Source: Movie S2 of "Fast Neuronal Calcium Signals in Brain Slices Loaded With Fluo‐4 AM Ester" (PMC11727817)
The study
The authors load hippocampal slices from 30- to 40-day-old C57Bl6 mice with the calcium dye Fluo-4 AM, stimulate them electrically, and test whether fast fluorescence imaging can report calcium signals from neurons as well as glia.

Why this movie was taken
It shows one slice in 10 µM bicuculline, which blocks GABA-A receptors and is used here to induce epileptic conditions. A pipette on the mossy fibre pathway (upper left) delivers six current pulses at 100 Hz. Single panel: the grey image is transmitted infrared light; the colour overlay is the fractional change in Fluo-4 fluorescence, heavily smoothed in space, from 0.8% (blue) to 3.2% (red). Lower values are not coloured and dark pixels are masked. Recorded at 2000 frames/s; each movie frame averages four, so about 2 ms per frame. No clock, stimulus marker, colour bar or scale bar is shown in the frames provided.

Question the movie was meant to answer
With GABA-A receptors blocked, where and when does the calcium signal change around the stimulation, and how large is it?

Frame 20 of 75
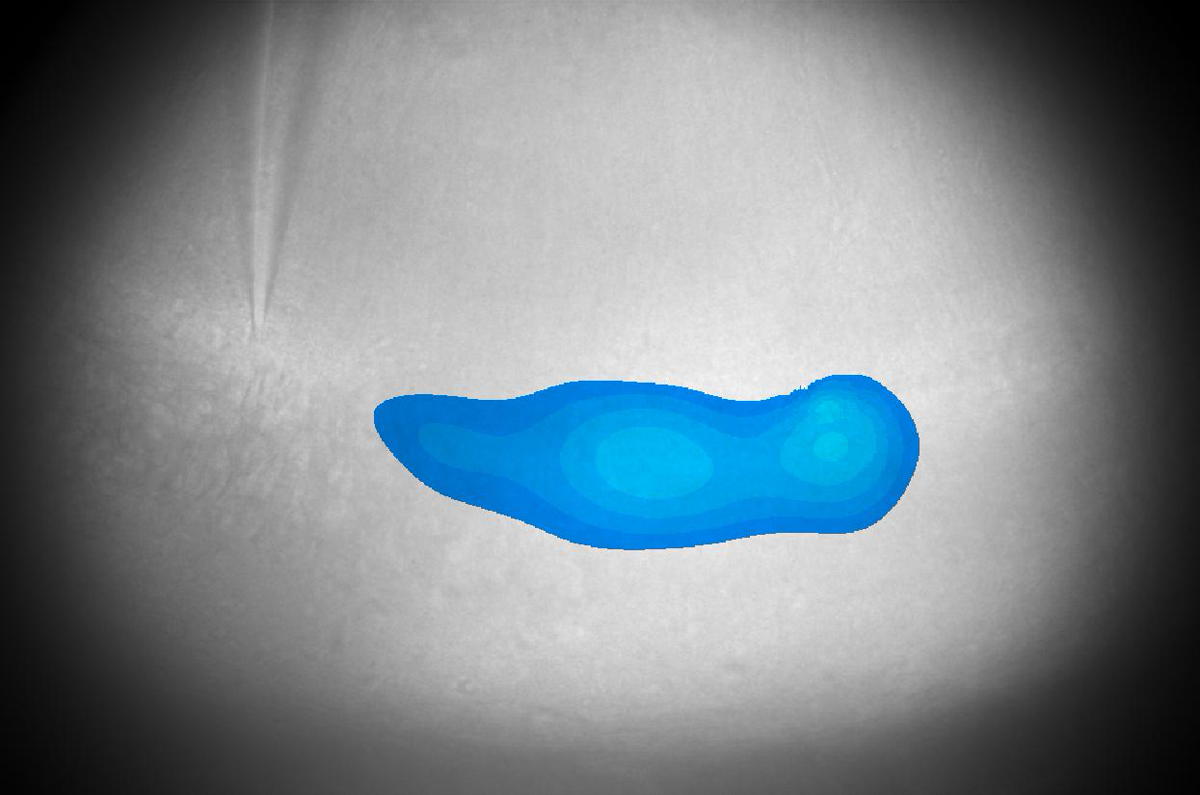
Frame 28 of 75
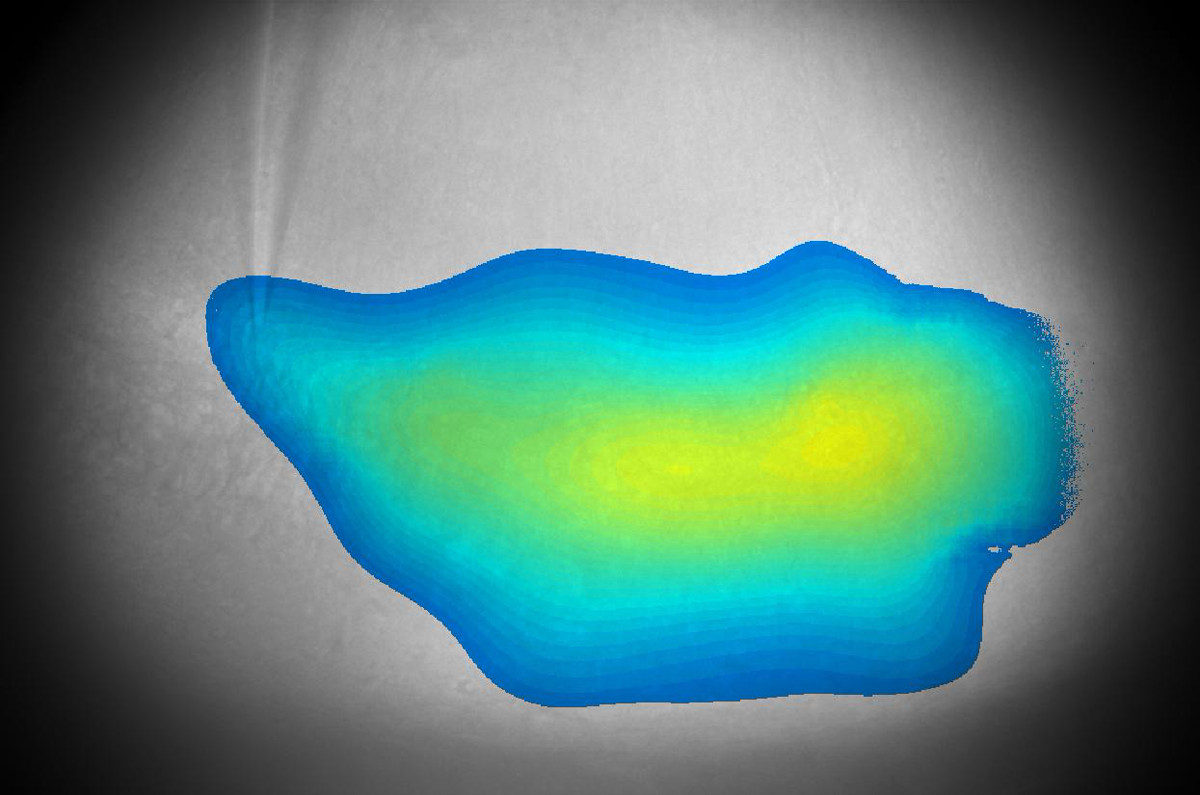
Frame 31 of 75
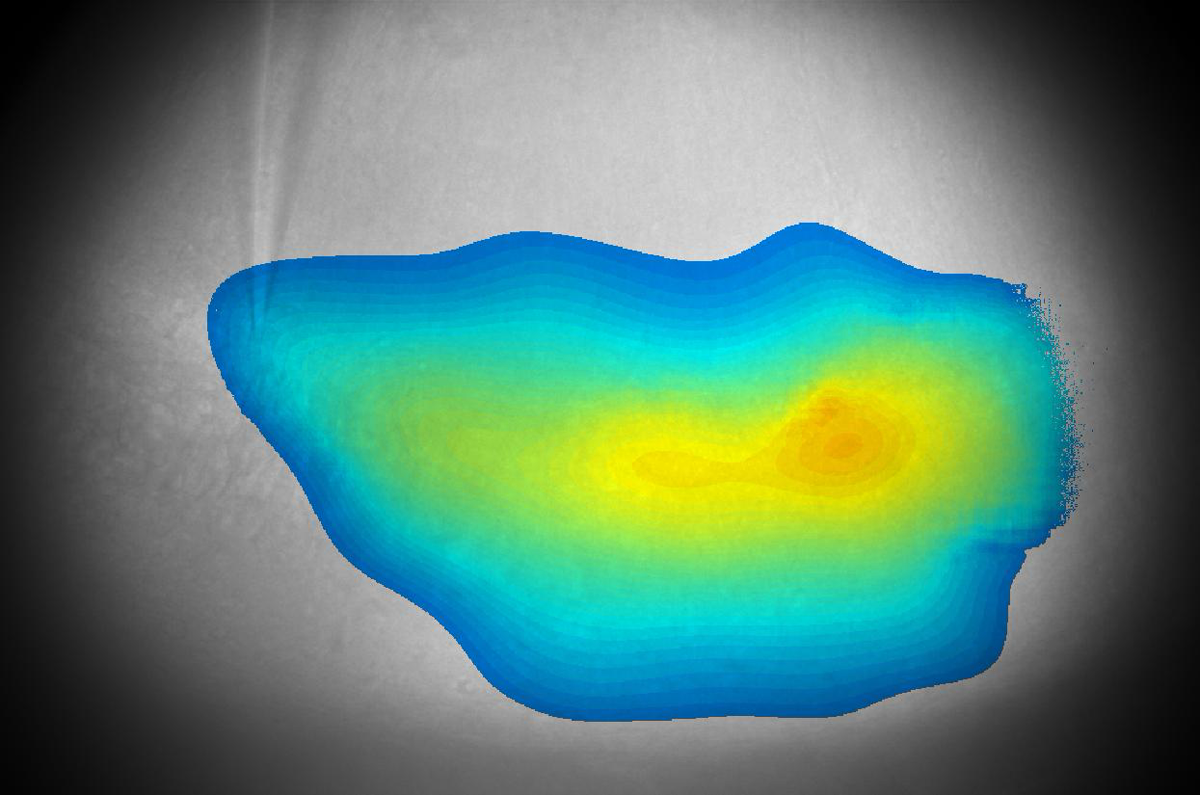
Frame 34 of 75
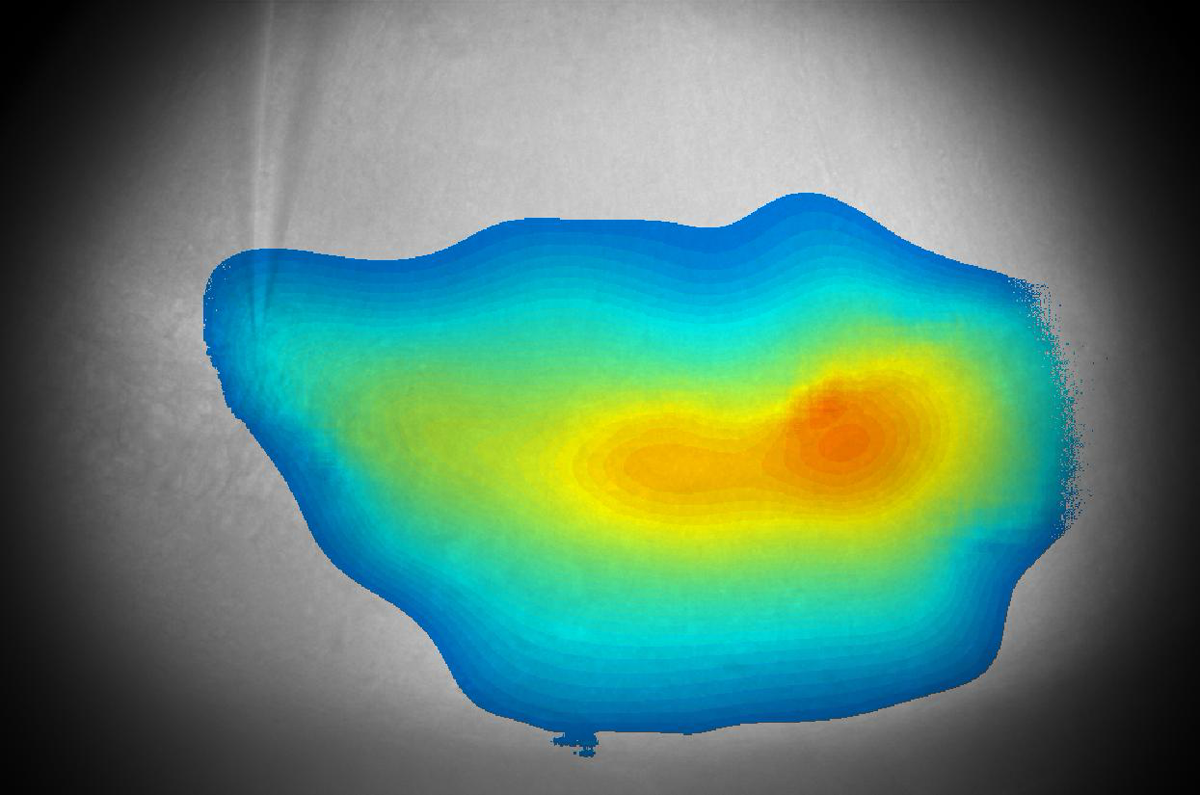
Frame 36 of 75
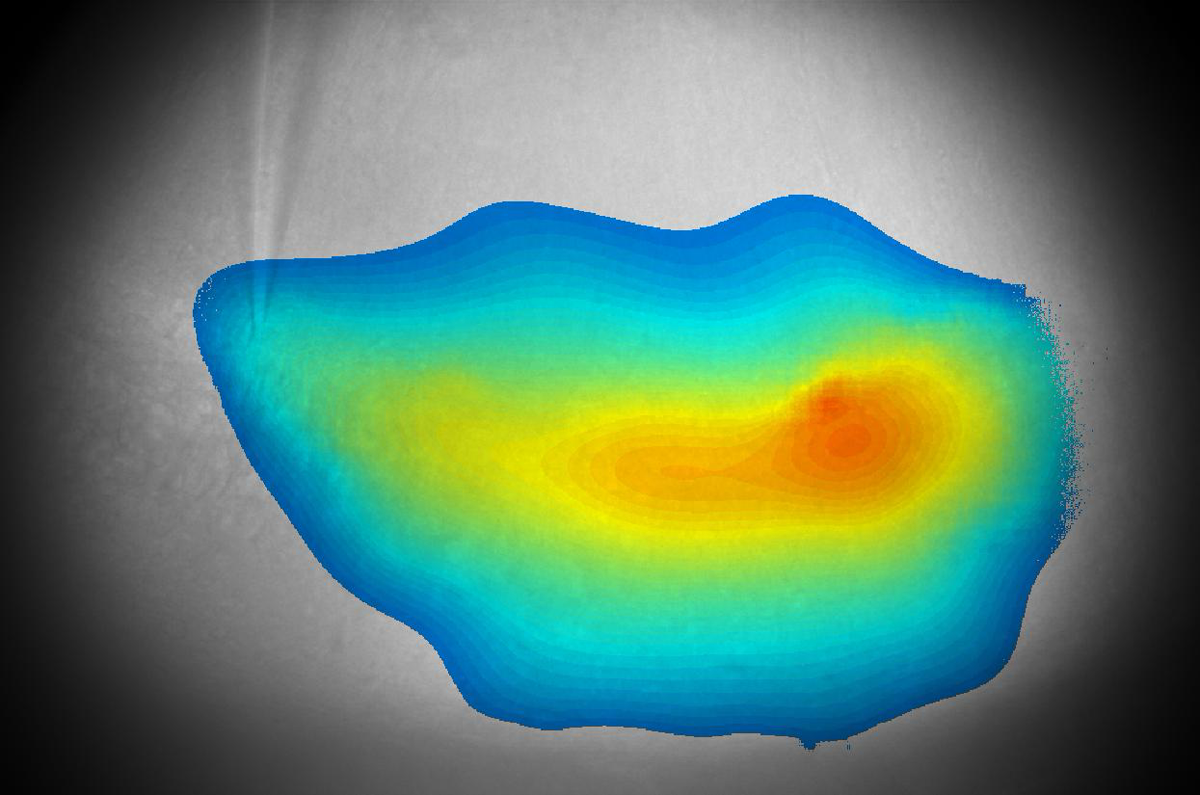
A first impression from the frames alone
The largest calcium response is far from the stimulated site. Frames: the tissue with the largest fractional Fluo-4 change (about 2.8% near frame 45) lies at the far end of the strip. Tissue at the tip reaches only about 1.4%, and the gradient runs upward away from the pipette for the rest of the movie. Static light scatter from the tip or passive current spread should give a maximum at the tip. Knowledge: Schaffer collaterals and CA3 recurrent collaterals can carry excitation away, and disinhibition can amplify it. Inference: cells there receive convergent synaptic drive, or bundled axons and terminals there contribute much of the signal. Uneven dye loading, resting fluorescence or illumination could also produce it, and no control is shown.

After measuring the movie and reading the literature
Disinhibited slice responds most away from pipette
In the displayed map of one brain slice with inhibition blocked, the calcium response was largest along a downstream strip up to half a millimetre from the stimulating pipette; the paper pictures this but does not comment on it, and heavy smoothing leaves the true size of the difference uncertain.

First, what could not be tested: this slice is not shown before bicuculline, with glutamate receptors blocked, or without smoothing, and no resting-fluorescence map is given. The cause is therefore inferred, and the finding rests on one slice (1 of 1 bicuculline movies; 0 of 2 others).

What is seen: when a mossy-fibre pipette is pulsed, one expects the strongest calcium signal beside it. In this map it is elsewhere. Decoded into percentages, the tip reaches 1.29%, the middle of a downstream strip 2.71% and a focus about half a millimetre away 2.86%. The far maximum exceeds anything within 100 px of the tip in 54 of 54 frames. The first reader's observation is correct, with a correction: the far focus beats mid-strip by only 0.14%. The contrast is strip against tip, and its size is uncertain, from 1.6- to 2.2-fold by how the tip is drawn.

The same processing of the control and 4-AP movies peaks at the tip, which argues against a camera hot spot. Smoothing is the serious rival. In a worst-case simulation a 50-µm tip source keeps 0.19 of its height while a broad strip keeps nearly all, and the tip value here matches no MF point in Fig 3d. Two facts limit this: compact tip foci survive in the other movies, and none of the 11 unsmoothed bicuculline MF values exceeds about 2.7%. The direction probably stands; the ratio may be near 1.

The strip follows the bright transmitted band in the area labelled CA1. I infer CA1 pyramidal cells driven by CA3 and released from inhibition. Glutamate block supports a synaptic origin away from the tip, but in control medium. Bundled axons and terminals, the first reader's alternative, fit less well but are not excluded. Against a simple relay, no front is resolved along the strip.

Is it new? Fig 3a already shows red along CA1 and cyan at the pipette. The text mentions only rapid spread, and the Discussion says signals away from the electrode are smaller. Fig 3d agrees on average, and its unpaired dots do not let me count exceptions. Under bicuculline, epileptiform oscillations elsewhere also peak at a network-determined place, though in CA3c (PMC7188778), and GABA-A blockers expand CA1 activity (PMC10481167).

Verdict: a real pattern in the map of one slice, probably ordinary disinhibited CA3-to-CA1 recruitment exaggerated by filtering, already plotted by the authors. The decisive test is an unsmoothed profile from tip along the cell layer in the archived bicuculline slices, especially the one recorded before and after drug.

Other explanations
(1) Tip response under-read by smoothing (41-px average, then three 80-px Wiener passes). For: my worst-case simulation leaves 0.19 of a 50-µm source; the approximate MF box here gives 1.28%, but Fig 3d has no bicuculline MF point near 1.28 (neighbours about 1.1 and 1.5); tip decay -1.9%/s against the paper's MF mean -8.5%/s; MF is the largest unsmoothed trace in Fig 3c. Against: under the same pipeline compact tip foci survive (4-AP: 3.56%, equivalent diameter 96 px; control 174 px), and the Fig 3d ceiling of about 2.7%. Sole cause of the reversal about 0.15; very likely inflates the ratio. (2) Uneven F0, loading or glial background: the ridge follows the cell layer. Against: little distant signal in control, but in other slices. Sole cause about 0.12. (3) Fixed camera or illumination hot spot: S1 has none and the late S3 far maximum is at (742,567); about 0.02. (4) Direct activation of passing Schaffer axons: near-simultaneous onset fits; weak distant signal in control and in N=7 glutamate block argues against; about 0.05. (5) Glial waves: half-peak within a few frames of first colour is too fast; about 0.01.

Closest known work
Nearest: PMC11727817 (source, opened): same experiment, plotted in Fig 3a, unremarked. PMC7188778 (opened): rat ventral slices in bicuculline stimulated in CA3 or CA1 give oscillations largest in CA3c whichever site is used. Same: under GABA-A block the maximum is set by the network, not the electrode. Differs: field oscillations, single pulses, maximum in CA3c, not CA1. PMC10481167 (opened passages): voltage-dye imaging; picrotoxin/gabazine expand and prolong CA1 activity. Differs: voltage, Schaffer stimulation, no distal-versus-stimulated comparison in the passages read. PMC13167447 (opened passages): same group and pipette placement, Calbryte520 plus voltage dye, no bicuculline in the passages returned; smaller distal depolarizations. Left as new: only the explicit statement, for one slice, that the strip exceeds the stimulated site. Albowitz 1997 is cited by the paper; searched, not found, not opened.

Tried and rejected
Minimum-hue peak finding: mask-edge pixels gave false red; replaced by jet decoding with local averaging. Travelling front along the strip: half-peak frames differ by at most about 2, none resolved. Pulse-locked steps: seen at the 4-AP tip, not clear at the distal focus. Camera hot spot: rejected. Infrared brightness as F0 proxy: correlation 0.64 but not Fluo-4 fluorescence and shaped by vignetting, not used. Onset at strip before tip: not claimed, sub-0.8% values are hidden. Search for the paper's figures as files to digitise them: not in the sandbox, so Fig 3d values are read by eye. The first version's flat '2.2-fold' was narrowed after checks.

